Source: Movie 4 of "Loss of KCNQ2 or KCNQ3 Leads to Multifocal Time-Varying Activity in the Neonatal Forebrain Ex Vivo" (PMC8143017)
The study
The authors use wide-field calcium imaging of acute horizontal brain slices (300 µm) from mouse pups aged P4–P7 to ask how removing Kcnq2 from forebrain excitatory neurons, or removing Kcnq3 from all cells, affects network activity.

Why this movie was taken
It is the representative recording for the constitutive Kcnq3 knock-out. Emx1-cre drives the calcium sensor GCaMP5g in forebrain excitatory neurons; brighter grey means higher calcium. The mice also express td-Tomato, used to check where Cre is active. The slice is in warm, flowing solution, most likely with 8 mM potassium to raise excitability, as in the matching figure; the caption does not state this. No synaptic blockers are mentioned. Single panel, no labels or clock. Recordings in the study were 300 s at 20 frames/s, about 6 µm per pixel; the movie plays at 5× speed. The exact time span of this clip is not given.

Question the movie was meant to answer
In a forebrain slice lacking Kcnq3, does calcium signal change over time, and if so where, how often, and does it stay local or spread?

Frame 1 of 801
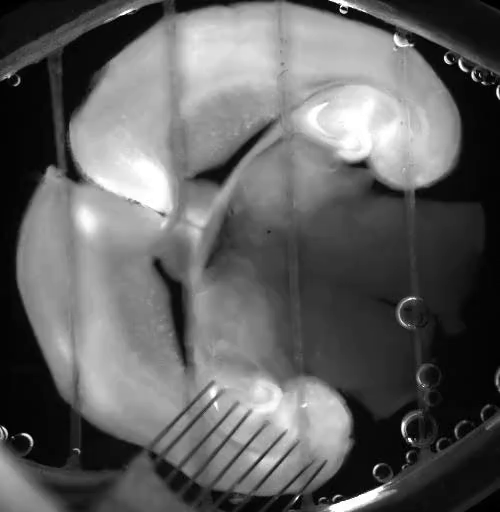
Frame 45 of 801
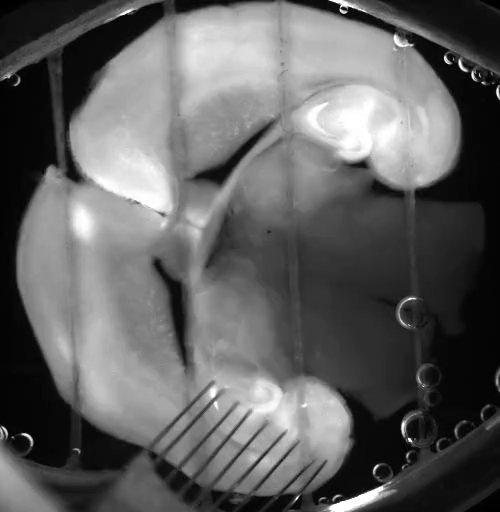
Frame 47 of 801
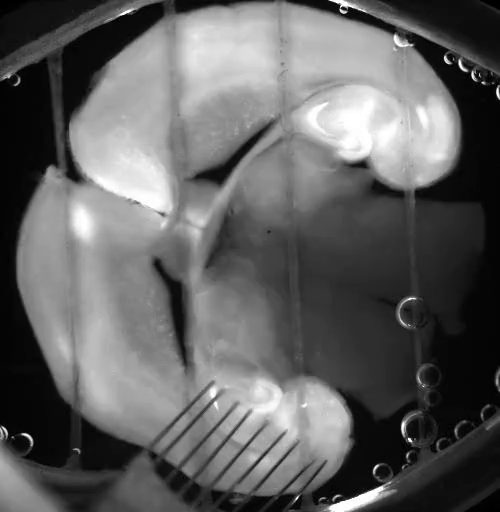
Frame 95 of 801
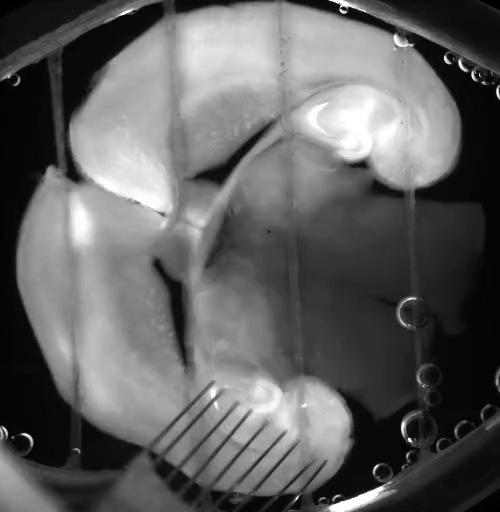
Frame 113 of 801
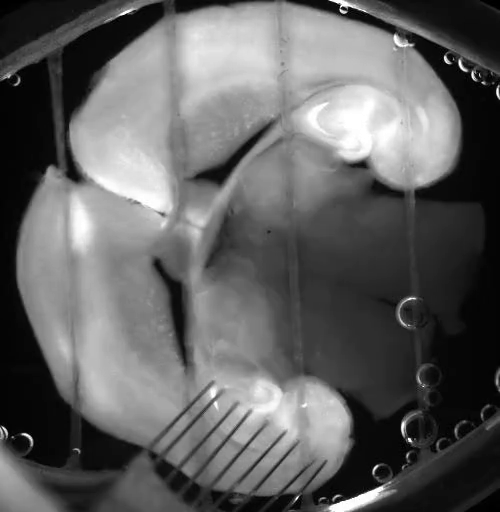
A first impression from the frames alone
One active zone creeps along the deep layers for the whole movie, recruiting ahead and switching off behind. Seen: the leading edge first lengthens away from the frontal pole while the rear stays put (to about frame 167). The rear then detaches, and the whole zone shifts to lateral cortex. Tissue it has left does not visibly re-ignite. Known: synaptic bursts cross cortex in well under a second, and cortical spreading depolarization moves at about 2–9 mm/min. The estimated pace here (about 0.4 mm/min, if a frame is 0.2 s) is below both. Inference: a self-propagating focus with a long refractory wake, carried by potassium, gap junctions or slow loss of inhibition ahead of the front. Its narrow path along the bottom of cortex raises the possibility that layer 6b or subplate neurons carry it, since these are present and well coupled at this age.

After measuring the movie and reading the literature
A slow seizure-like patch crawls along neonatal cortex
In one brain slice from a newborn mouse lacking Kcnq3, one patch of active cortex crawls along the middle-to-deep layers for the whole movie while its back edge switches off; similar crawling appears in both Kcnq2-mutant movies but not in the one control, and its cause and true speed are untested.

Untested first: this clip has no potassium, DC-potential, blocker or layer-marker recording, and neither its scale nor its frame time is given. The cause is therefore inferred.

What is seen is one crawling zone, in 1 of 2 hemispheres of one Kcnq3-null slice. It is active near the frontal pole at frame 1, lengthens with its rear fixed until about frame 161, then the rear lets go and the zone moves on toward lateral cortex. The lead moves 0.228 px/frame and the rear 0.277, with overlapping ranges; 0 of 141 rows re-lit before the clip ended. The slice does not move. The front is still bursting at the end.

The interpretation is partly supported. The activity peaks at roughly 60-75% of cortical depth, with a weaker superficial flank and an anchor-thread shadow between; layer 6b is neither singled out nor excluded. 'Slower than spreading depolarization' rests on 6 um/px and 0.2 s/frame. At 6 um/px the whole slice would be under 3 mm wide, too small by anatomy, and event durations suggest shorter frames. The lead range is 0.41-4.1 mm/min, which includes slice SD at 2.1-2.3 and a potassium-diffusion model at about 2. A carrier needing no glutamate sits badly with the paper, where fast synaptic blockers eliminated neocortical activity in other Kcnq3-null slices, apart from a few anterior points.

Late in the path, bursts every 18-21 frames are in step within 2 frames, though correlation is weak at the ends of the zone (r 0.35-0.43) and bursts are not clear early. Fast bursts inside a slow envelope favour a seizure-like front (about 60%) over classical SD (about 17%), but the early part cannot separate them. The other hemisphere's posterior plateau advances in a step, not a crawl.

Crawling with a departing rear recurs in both Kcnq2-mutant movies, and not in the single control: 3 of 9 boxes over four movies. One movie per condition cannot show a genotype effect.

The paper reports migrating activity, calls Kcnq3-null slices similar, and proposes potassium diffusion, but its Kcnq3 figures (10-13) plot no front. Its 0.73 mm/s is about 9-107 times faster than this crawl, though it averages between time-ordered regions over 20 hemispheres and was not recomputed here. Nearest known is the paper itself; what is left as new is the measured slow front and its late synchronous bursts. A new case of a known kind.

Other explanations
1. Spreading depolarization proper, about 17%. For: speed range includes WT slice SD of 2.1-2.3 mm/min; one pass, 0 of 141 rows re-lit; no clear ripples early. Against: rhythmic bursts late in the path; narrow zone. Deciding test (DC potential) not available.
2. Non-synaptic front (gap junctions or potassium without glutamate), about 8%. For: a front crawls in Kcnq2-mutant Movie 3 with PTX/APV/NBQX present; the authors' potassium model. Against: blockers eliminated neocortical activity in Kcnq3-null slices, with the few Fig. 12B points as a caveat.
3. Layer 6b/subplate carrier, about 6%. For: mid-deep bias, deeper at start and end. Against: peak at about 60-75% depth and a co-active superficial flank. No marker, so not excluded.
4. Slow loss of inhibition ahead of the front, alone, about 6%. Untested here; picrotoxin nearly doubled the paper's velocity in Kcnq2-null slices, so GABA can restrain spread.
5. Drift, focus, bubble or wash-in artefact, about 3%. Shifts <=0.05 px and static CV 0.13% argue against the first three; slow solution exchange is not excluded, but other sites do not follow one sweep.

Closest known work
Nearest: PMC8143017 (source, opened): migrating activity, including in this movie's genotype, and a potassium-diffusion model. Left as new: the measured slow front with its rear switching off, and late bursts synchronous inside it, in one Kcnq3-null hemisphere.
PMC8797236 (opened): rat slices, ictal discharges at 0.52 mm/s median; simulation without spreading synapses gives 0.01-0.1 mm/s patterns. Same slow-front, fast-discharge architecture; faster measured front.
PMC7147746 (opened): model of potassium diffusion, 0.03-0.035 mm/s, near my central estimate; theory, and it favours synaptic spread for usual ictal fronts.
PMC12136302 (opened): SD in mouse neocortical slices, 2.1-2.3 mm/min; KCl-evoked, with DC shift.
PMC5983178: tried, not in the open collection. PMC4877528: search hit, not opened.

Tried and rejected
Drift/focus and clipping as cause: rejected. Ripples as compression artefact: unlikely, steps come near every 250 frames while ripples are local and every 18-21. Two separate laminar strips: gap coincides with the thread, so not accepted. Ripple driven by the opposite posterior cortex: weak, r 0.29. Movie 1 right posterior cortex gave a fitted slope (-0.089, r -0.88), but it comes from two separate event times (about 290-330 and 779), not a front. Movie 2 bottom (r 0.73) and Movie 3 posterior (r -0.73) were not clean fronts and are not counted. True frame rate: no movie file in the sandbox. Literature searches returned no slow layer-6b or gap-junction front in neonatal cortex; not proof of absence.

